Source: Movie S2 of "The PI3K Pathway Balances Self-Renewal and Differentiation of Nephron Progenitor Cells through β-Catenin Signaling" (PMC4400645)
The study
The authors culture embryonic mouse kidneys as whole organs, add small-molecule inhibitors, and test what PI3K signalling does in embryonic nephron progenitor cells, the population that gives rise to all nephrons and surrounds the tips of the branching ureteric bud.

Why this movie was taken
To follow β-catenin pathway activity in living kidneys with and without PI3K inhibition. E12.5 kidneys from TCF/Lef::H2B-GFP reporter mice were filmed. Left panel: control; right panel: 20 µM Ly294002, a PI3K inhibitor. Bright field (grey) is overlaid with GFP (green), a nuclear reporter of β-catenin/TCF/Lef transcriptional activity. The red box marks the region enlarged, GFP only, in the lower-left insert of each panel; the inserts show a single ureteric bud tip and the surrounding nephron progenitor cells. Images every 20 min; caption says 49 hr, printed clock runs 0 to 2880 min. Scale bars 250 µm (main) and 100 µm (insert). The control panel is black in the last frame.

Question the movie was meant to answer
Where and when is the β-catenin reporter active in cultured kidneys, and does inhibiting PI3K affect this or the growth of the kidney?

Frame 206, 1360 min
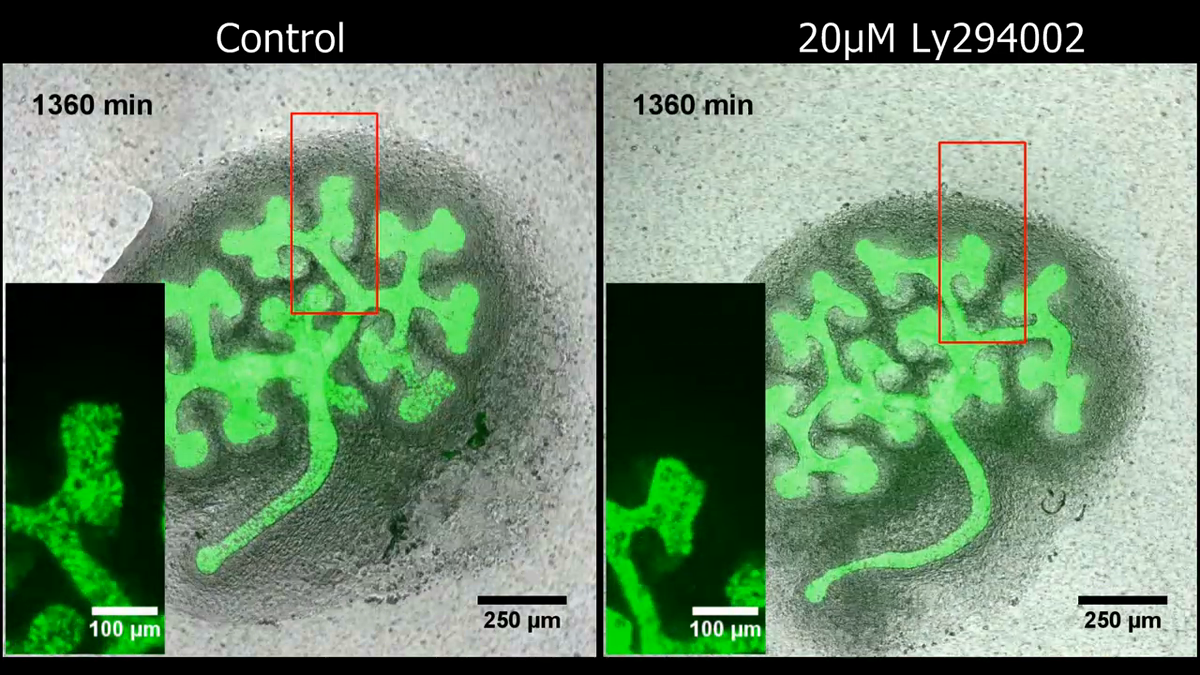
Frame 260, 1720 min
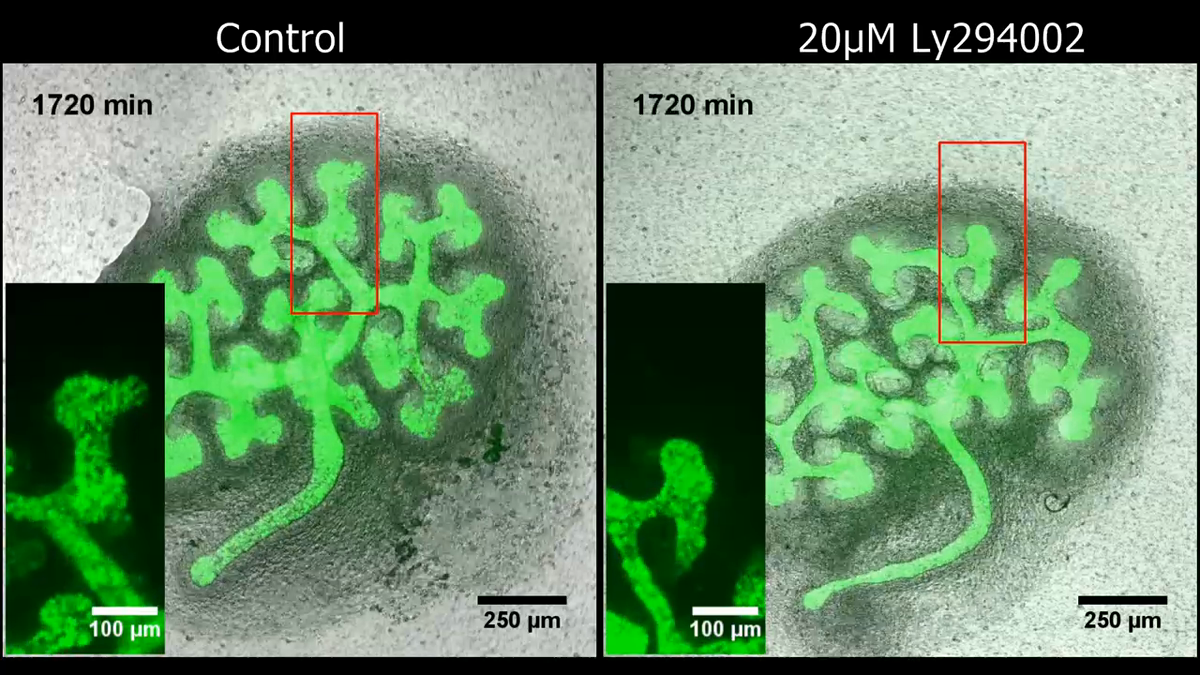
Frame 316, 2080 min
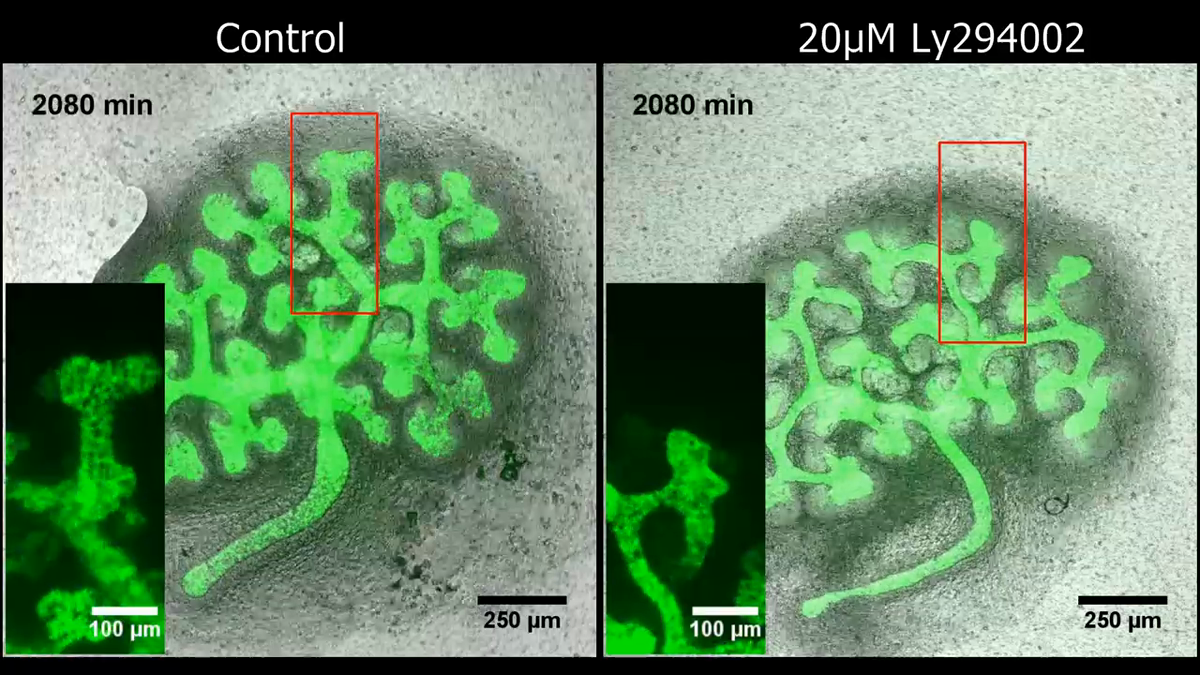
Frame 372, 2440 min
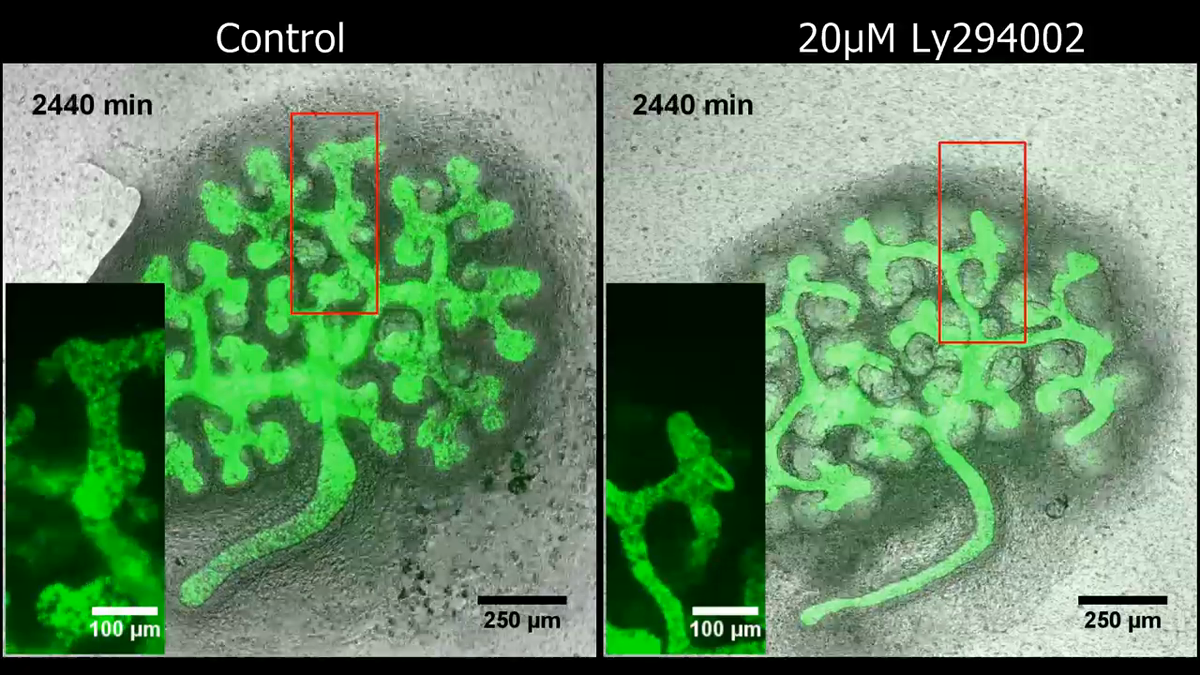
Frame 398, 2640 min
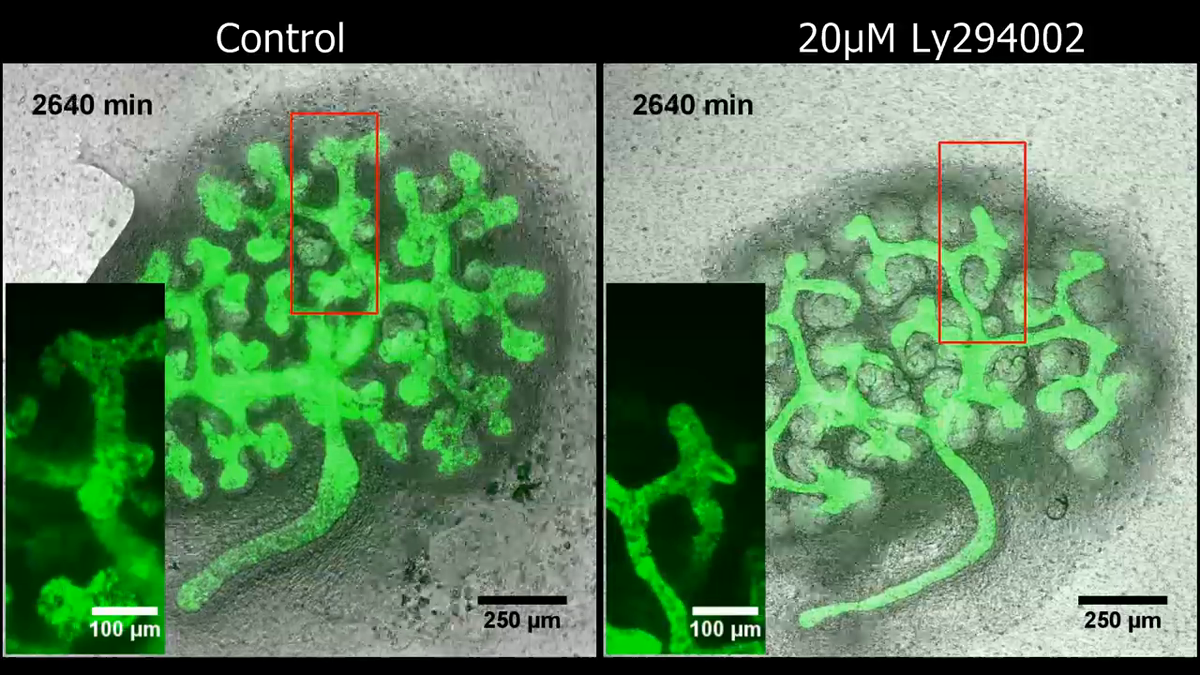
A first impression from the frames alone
Weak β-catenin reporter appears in progenitor territory under PI3K inhibition, followed by rounded bodies there. In the frames, weak signal gathers outside the boxed treated tip from about 1280 min. By 1840-2080 min it includes spots separate from the bud, and pale masses beyond several tips become rounded bodies. The control's outer tips still face plain mesenchyme. PI3K/AKT is usually thought to restrain GSK3, so inhibiting PI3K would be expected to lower β-catenin activity, not raise it. Probably progenitors leave the undifferentiated state and are induced on the wrong side of the tip. Autofluorescent dying cells, glow from the bud, or normal crook aggregates displaced as the bud thins are alternatives.

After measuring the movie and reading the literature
Early, misplaced nephrons when PI3K is blocked
In one cultured mouse kidney with PI3K blocked, weak β-catenin reporter patches appear in the stem-cell cap beside a branch tip and misplaced rounded bodies form around several tips, which is the source paper's own main result, marked with arrowheads in its figure of this same kidney.

A growing kidney keeps a cap of nephron progenitors around each ureteric bud tip. Some are normally induced in the crook beneath the tip; the rest stay in reserve. The first reader saw weak β-catenin reporter signal in the cap of a PI3K-inhibited kidney, then rounded bodies there.

What speaks against the reading comes first. The same score on the second Ly-only insert (mmc4) found no patch clear of the insert edge, so detached signal is resolved in 1 of 2 inserts. The control insert gives scores as high or higher, up to +70, in granular spots attached to its tip. Background jumps in both panels, and focus in the treated one, between frames 181 and 184, so an onset near 1280 min cannot be trusted. No caspase stain, GFP-negative littermate or cell tracking exists for this movie.

What is seen: after removal of distance-matched glow, the treated tip's left flank carries a patch mostly 30-36 grey levels above its surroundings at frames 198-260, against 3-13 on the other flank, and its maximum later lies 34-40 px from the bud. A second patch follows on the right flank. By frame 430, about 5 of 8 outer treated tips have a cap-side body, three clearly on the outer side and the rest in clefts; in control, 0 of about 10 have an outer one, with one cleft body. mmc4 repeats the bodies at about 4 of 8 tips but not at its upper tips. In mmc2 the Six2-GFP cap falls to zero with Ly and persists in control.

Misplaced induction of progenitors is the best explanation. Glow does not travel away from the bud, and displaced crook nephrons do not explain bodies outside the tips. The cause is not tested by these movies. It rests on the paper: JAG1, LEF1, PAX2 and CDH1 staining, raised Wnt4 and Lhx1, block by IWR1, and a second inhibitor. The paper also limits it: Ly alone does not induce isolated mesenchyme, and LEF1 looks unchanged in the cap at 24 h. The effect is permissive or additive.

This is the source paper's central claim. Its text cites this movie, Fig 3A places arrowheads on the signal, Fig S3A shows these two kidneys, and Fig 4B marks ectopic nuclei in a heat map. The group's eLife paper, opened, reports lower reporter activity in formed nephrons under the same drug, which fits the first reader's expectation there and leaves the late fading of the patches mostly known. The finding is correct, and already published from this movie.

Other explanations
(1) Bud glow plus the refocus: explains the early halo and part of the abrupt appearance at frames 181-184, and the failure in mmc4 leaves it open for faint signal. Against: asymmetric after distance matching and moves up to 40 px off while the bud thins. 0.15 for the GFP patches, about 0 for the bodies.
(2) Normal crook nephrons displaced as the bud thins: several cleft bodies could be these, and control has one cleft body too. Against: three bodies clearly outside their tips, and the paper labels ectopic JAG1 structures in the cap apart from normal nephrons (Fig S3C; Fig 2F-G). 0.06 as the whole account.
(3) Autofluorescent dying cells: apoptosis does rise with Ly, mainly around rather than in SIX2-positive cells (Fig S1K). Not tested in this movie. Against: organised bodies follow, and GFP-positive structures stain for CDH1. 0.03.
(4) Off-target Ly294002: GDC-0941 gives the same ectopic nephrons (Fig S1A-E), though reporter activity with it was not seen in what was opened. No separate mTOR inhibitor was found; a search of the paper for rapamycin returned nothing and mTORC1 staining also falls.

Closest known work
PMC4400645 (source, opened): the same finding in the same movie. What is left as new: only the imaging break near the claimed onset, and the fading of the patches.
PMC4337611 (eLife 2015, same group, opened): same reporter and 20 µM Ly294002; in formed nephrons reporter activity was low with PI3K blocked, over 22 h. Same reporter and drug; differs in cell type and direction, and it already covers most of the fading.
PMC7924951 (not opened, search abstract): high CHIR drives progenitor commitment; no PI3K in what was read. PMC3017038 (not opened): the reporter mouse.

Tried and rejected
Mean shell profile: did not separate treated from control. Whole-panel excess-green maps: too compressed for faint rim signal. Local-excess score: finds the treated patches but also fires on control spots, so a high score alone is not evidence of ectopic signal. Same score on mmc4: no patch clear of the insert edge, although Fig 4B marks ectopic nuclei at 48 h; counted as a failed repeat. Onset dating to single frames dropped because of keyframe steps about every 6 frames and the break at 181-184. Tip counts are by eye, unblinded.

